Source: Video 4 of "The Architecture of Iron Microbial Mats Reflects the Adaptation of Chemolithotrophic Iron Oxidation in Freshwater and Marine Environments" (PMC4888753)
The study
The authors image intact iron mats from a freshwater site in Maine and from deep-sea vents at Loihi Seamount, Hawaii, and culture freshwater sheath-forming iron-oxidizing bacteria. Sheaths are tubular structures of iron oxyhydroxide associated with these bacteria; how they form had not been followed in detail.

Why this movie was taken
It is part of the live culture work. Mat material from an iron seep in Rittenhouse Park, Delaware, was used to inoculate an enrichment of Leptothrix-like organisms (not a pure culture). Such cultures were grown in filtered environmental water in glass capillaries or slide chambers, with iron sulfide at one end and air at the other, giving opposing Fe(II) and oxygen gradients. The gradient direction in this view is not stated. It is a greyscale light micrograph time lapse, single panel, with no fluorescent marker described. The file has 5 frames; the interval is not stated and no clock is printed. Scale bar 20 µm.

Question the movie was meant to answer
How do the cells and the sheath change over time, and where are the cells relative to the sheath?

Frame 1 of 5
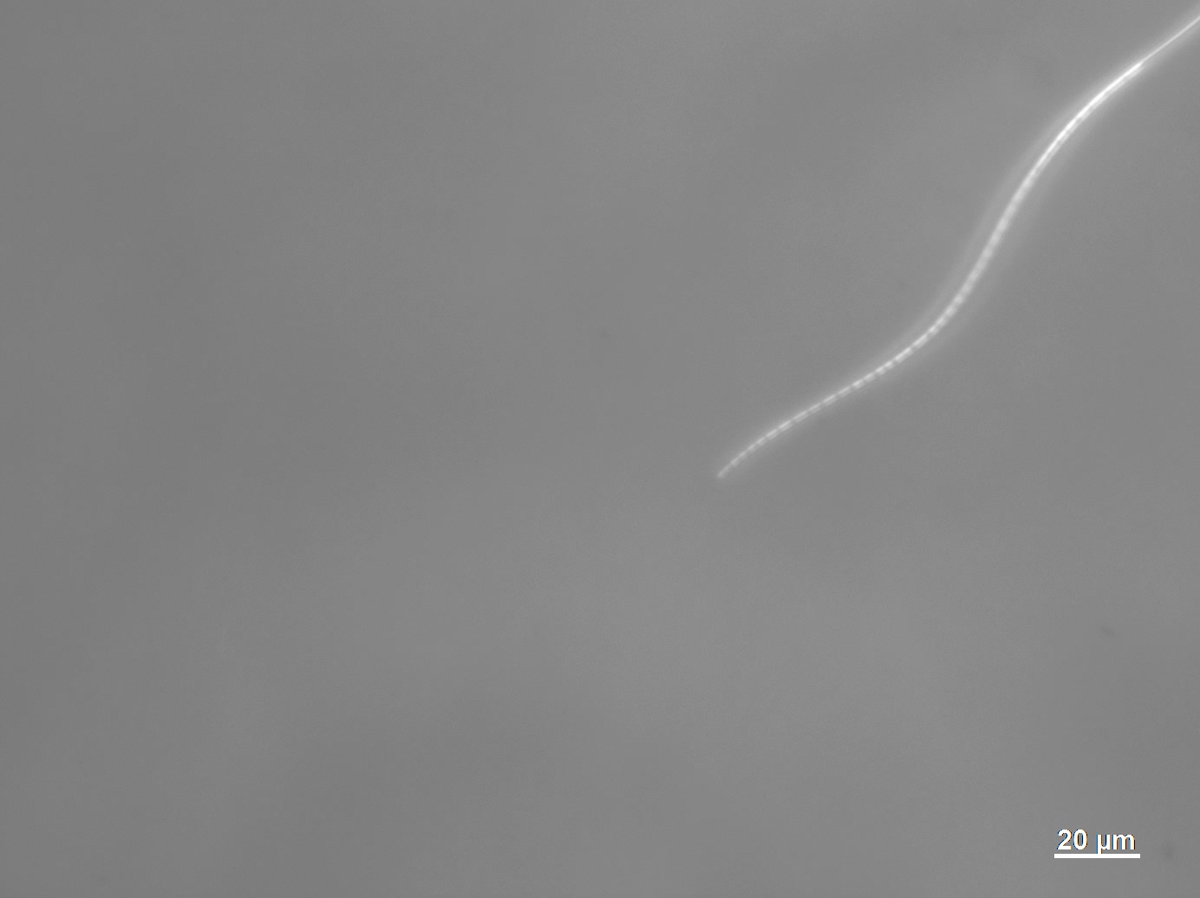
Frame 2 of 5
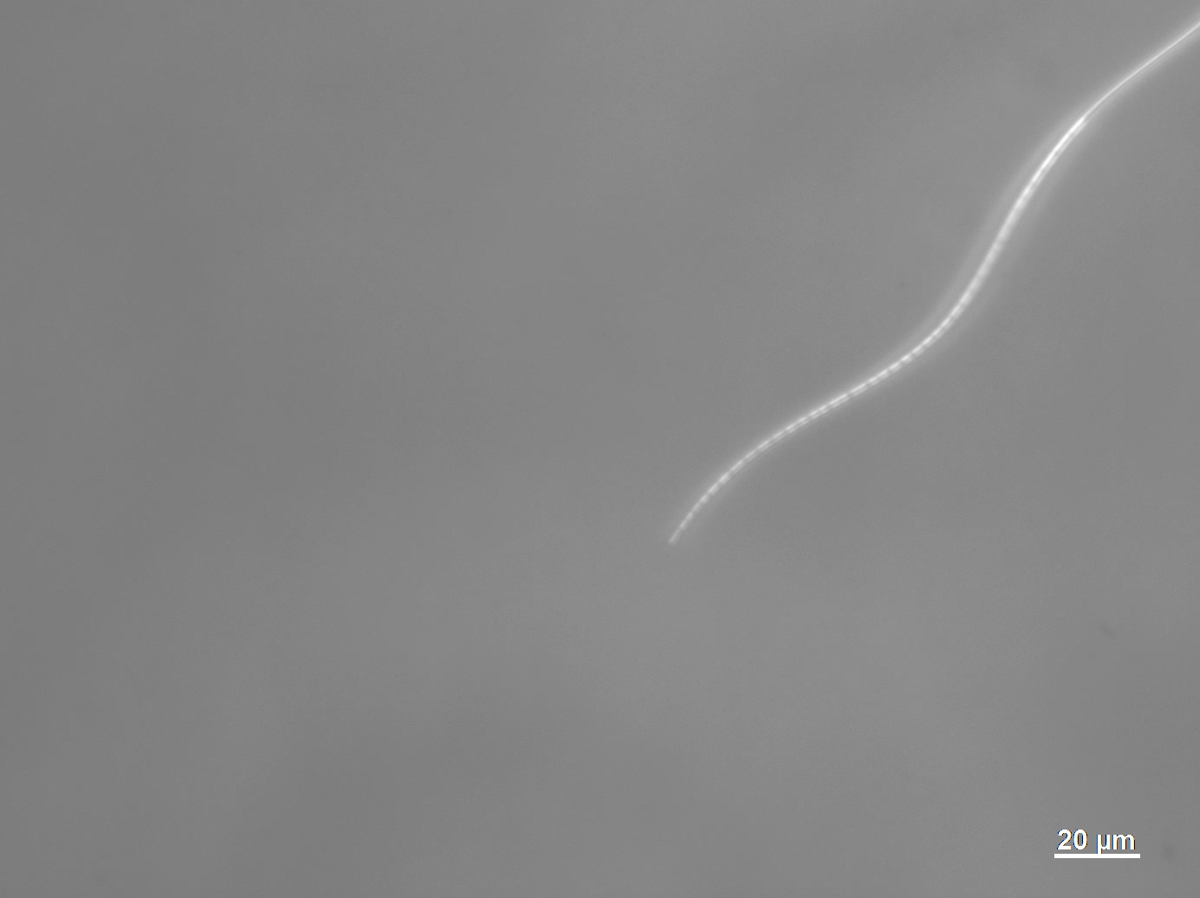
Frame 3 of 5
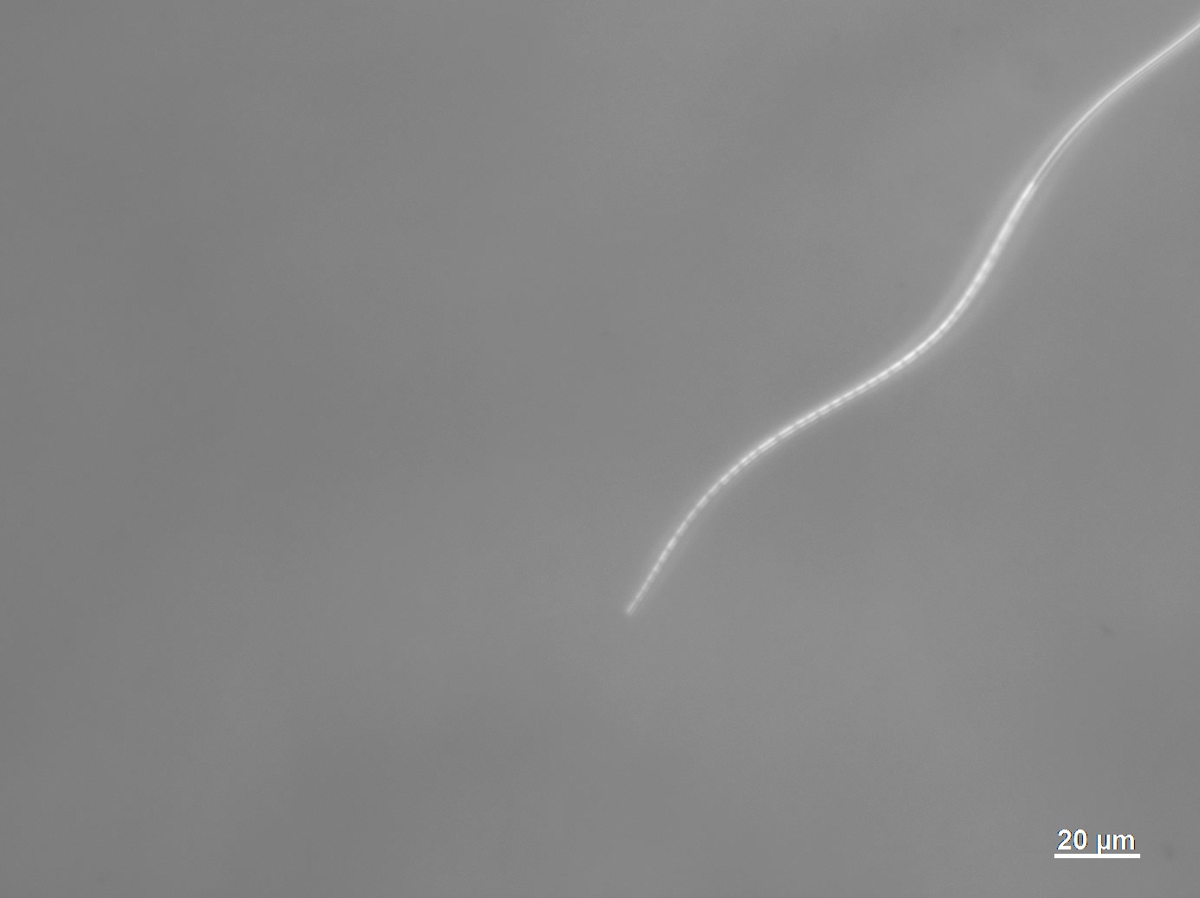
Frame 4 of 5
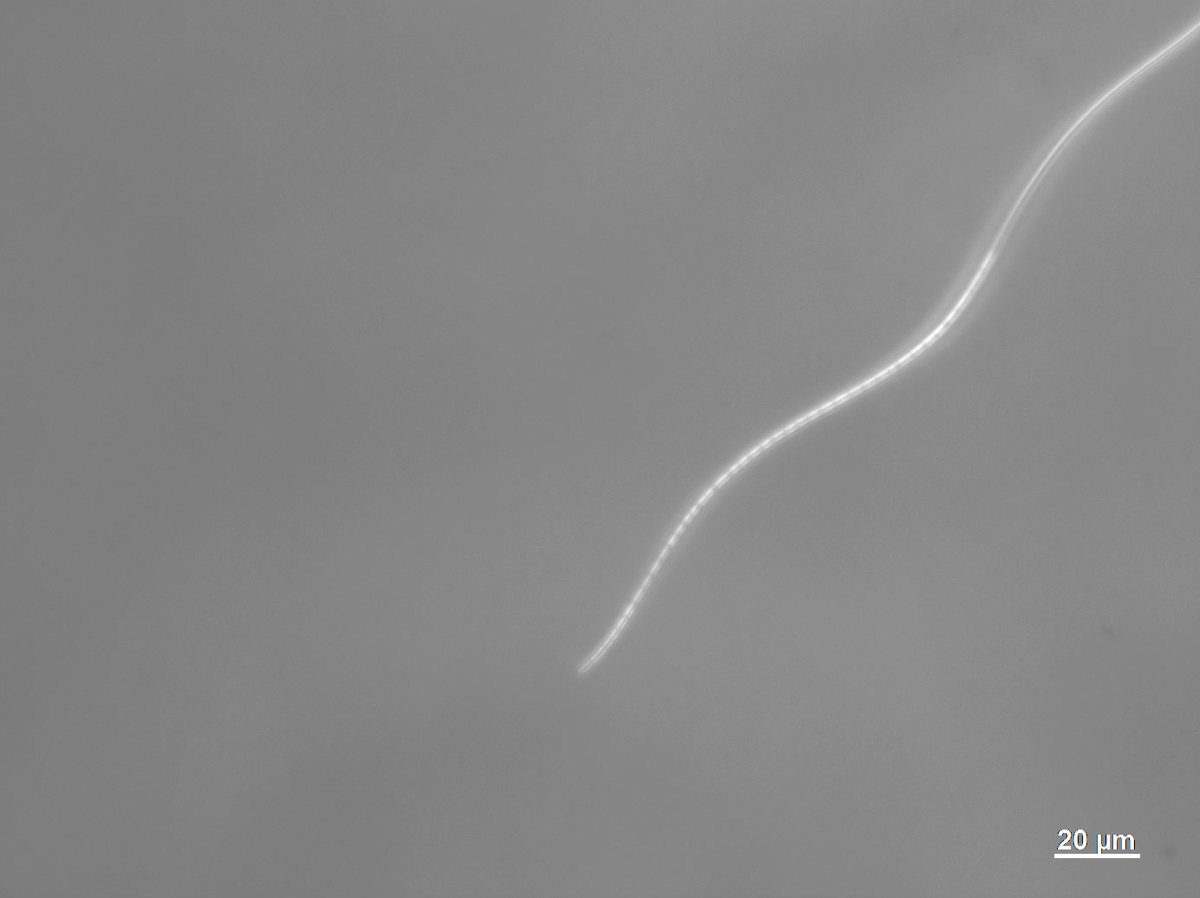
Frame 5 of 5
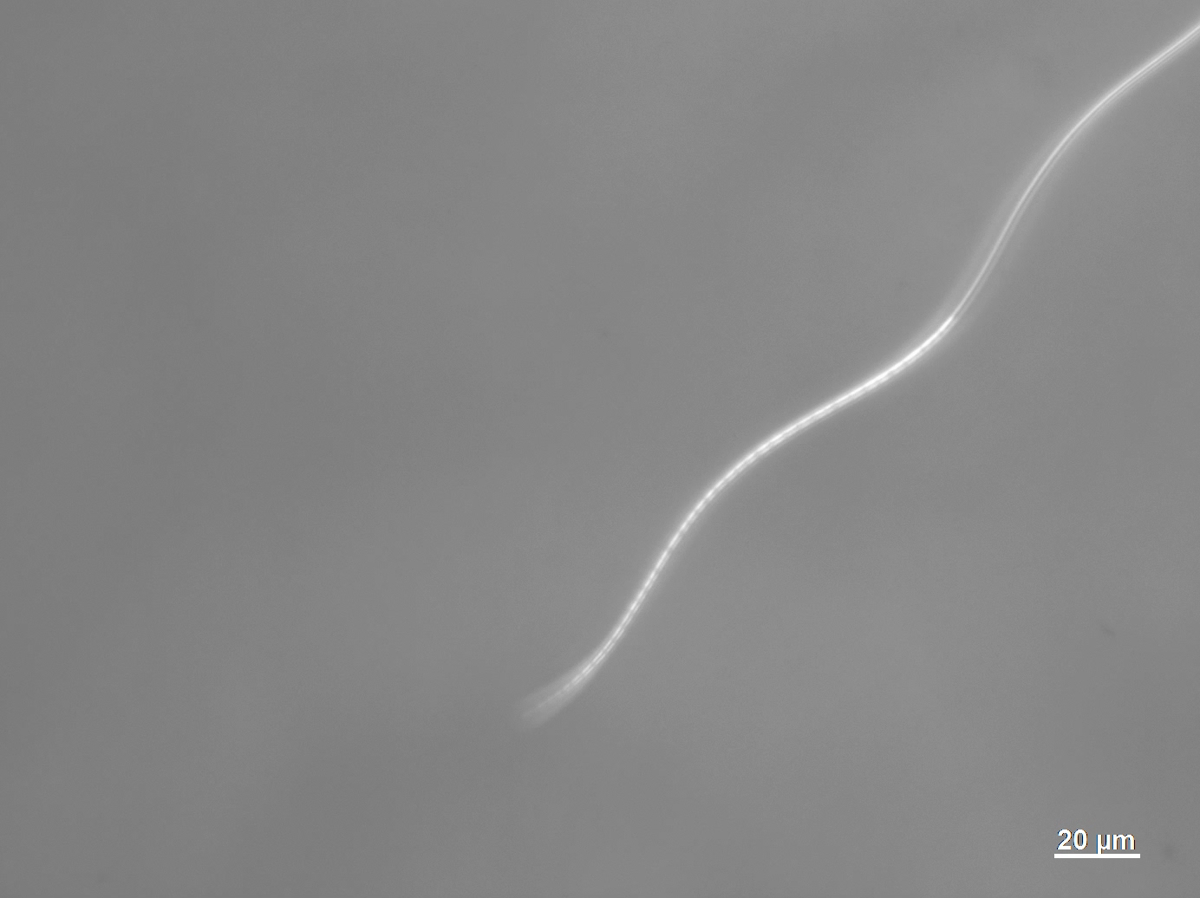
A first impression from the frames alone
About 40 cells travel as one inextensible train and leave their tube empty. The frames show tip, recognisable middle cells and last cell advancing by nearly equal steps (about 17-20 µm per frame, about 74 µm in all). Order and spacing are kept, with no straggler and no new boundary. Division cannot give this because the rear leaves its original position. Leptothrix ochracea chains of about ten cells are reported to leave their sheaths, so the behaviour has a precedent, but a train this long holding its spacing implies strong mechanical coupling or tightly shared propulsion. The coupling and the motor are inference.

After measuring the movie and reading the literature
Bacterial chain glides intact out of its tube
In one filament, a chain of about 40 iron-oxidizing bacteria moves forward about 18 µm per frame with its cell spacing kept and leaves an empty mineral tube behind, behaviour that the source paper already describes for this movie.

What cannot be tested comes first. No one cut the chain, measured a force, identified the organism in this view or sampled it at short intervals, so strong coupling and shared propulsion remain untested.

What is seen is one chain in five frames. I straightened the filament and placed the last cell, tip and constrictions along it. The last cell moves 17.6, 19.3, 19.1 and 17.5 µm. There are 38 to 40 constrictions, so about 40 cells. The chain stays 141–142 µm long in four of five frames. In all four steps the uneven spacing travels with the rear cell; one constriction stays about 127 µm ahead of it. Reversed or shifted patterns match much less well. An empty tube remains behind, and the background does not drift.

Some measurements limit this. The fifth frame is about 5 µm shorter, most likely because the tip tilts out of focus. Offsets of up to 1.1 µm occur near the tip. A few constrictions come and go between frames, so 'no new boundary' cannot be checked cell by cell. The first frame's path lies up to 2.5 µm aside.

Videos 5 and 6 each show one more filament with finer sampling. With static fringes removed, cells in Video 6 follow the rear in 5 of 5 windows. Cells in Video 5 follow the tip in 9 of 10 windows, weakly in the back half. A simpler test had failed in many windows because of static fringes, and Video 5's rear is too poorly tracked to prove constant length. Video 7 cannot show cells.

Division cannot explain the motion, because the rear leaves its place. Sliding of the whole tube is unlikely, but the tube has no marks along its length. A connected chain keeps its spacing unless forces are large. No force is known here, so constant spacing fits physical links and says little about their strength or the motor.

The paper already reports the core: cells rapidly leave empty sheath behind, at 19 µm/min in this movie, with tens of cells in coordination. Figure 9A shows such a chain; Figures 1, 8 and 10 place cells in or at the ends of sheaths. Papers I opened cite older and later work on chains of 10–20 cells that move and leave sheath. The two key originals could not be read. What is left as new is a length bound for one longer chain. The finding is real, expected and in the source paper, so it scores low.

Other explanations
(1) Elongation by division: the rear would stay. Against: the rear advances 73.5 µm and length does not grow. Under 1%. (2) Tube and cells sliding together: tube remains behind the rear with its bends in place in frames 2–4 relative to 5. For: no axial marks on the tube, and frame 1 sits up to 2.5 µm aside, so some tube movement is possible. About 3% as main cause. (3) Drift or flow of the field: background shift 0–0.1 px. Under 1%. (4) Unconnected cells that each move at the same speed: sub-µm offsets over 74 µm make this unlikely, but shared drive without links is not tested. About 2%. (5) Optical beading: the barcode travels with the rear, not with the focal bands. Under 1%. Mechanisms not separable here: all cells propel, some push or pull, or sheath extrusion drives the train.

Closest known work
Nearest opened: PMC4888753 (source): same movie, behaviour and rate; only the length and spacing measurement is left as new. PMC5037351 (opened): cites van Veen 1978 for about 10 L. ochracea cells leaving their sheath at 1–2 µm/min; shorter and about ten-fold slower; its own strain OUMS1 makes sheath by another mode. PMC13386937 (opened): summarises Vesenka 2018, filaments of 10–20 cells moving in water and leaving a trailing empty tube; differs in chain length. PMC11412304 (opened): sheath production may assist motility. Not readable: Vesenka 2018 (not found by search) and van Veen 1978 (PMC281433), so either may already hold the spacing result. PMC12286601 and PMC11178357: search entries only, gliding of filamentous cyanobacteria.

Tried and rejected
Frame 5 shortening as compression: not adopted because the tip is visibly out of focus, but not disproved. Constrictions at 7–8 µm in frames 2 and 5 as divisions: they are absent in frames 3 and 4, so read as threshold noise. Offsets of 0.5–1.1 µm as travelling stretch: of the order of centreline and focus error, not resolved. Stripe speed without static-fringe removal: dominated by fringes, replaced by the co-moving test. Video 5 train length of about 145 µm from the kymograph: rough only, since the rear track is noisy.

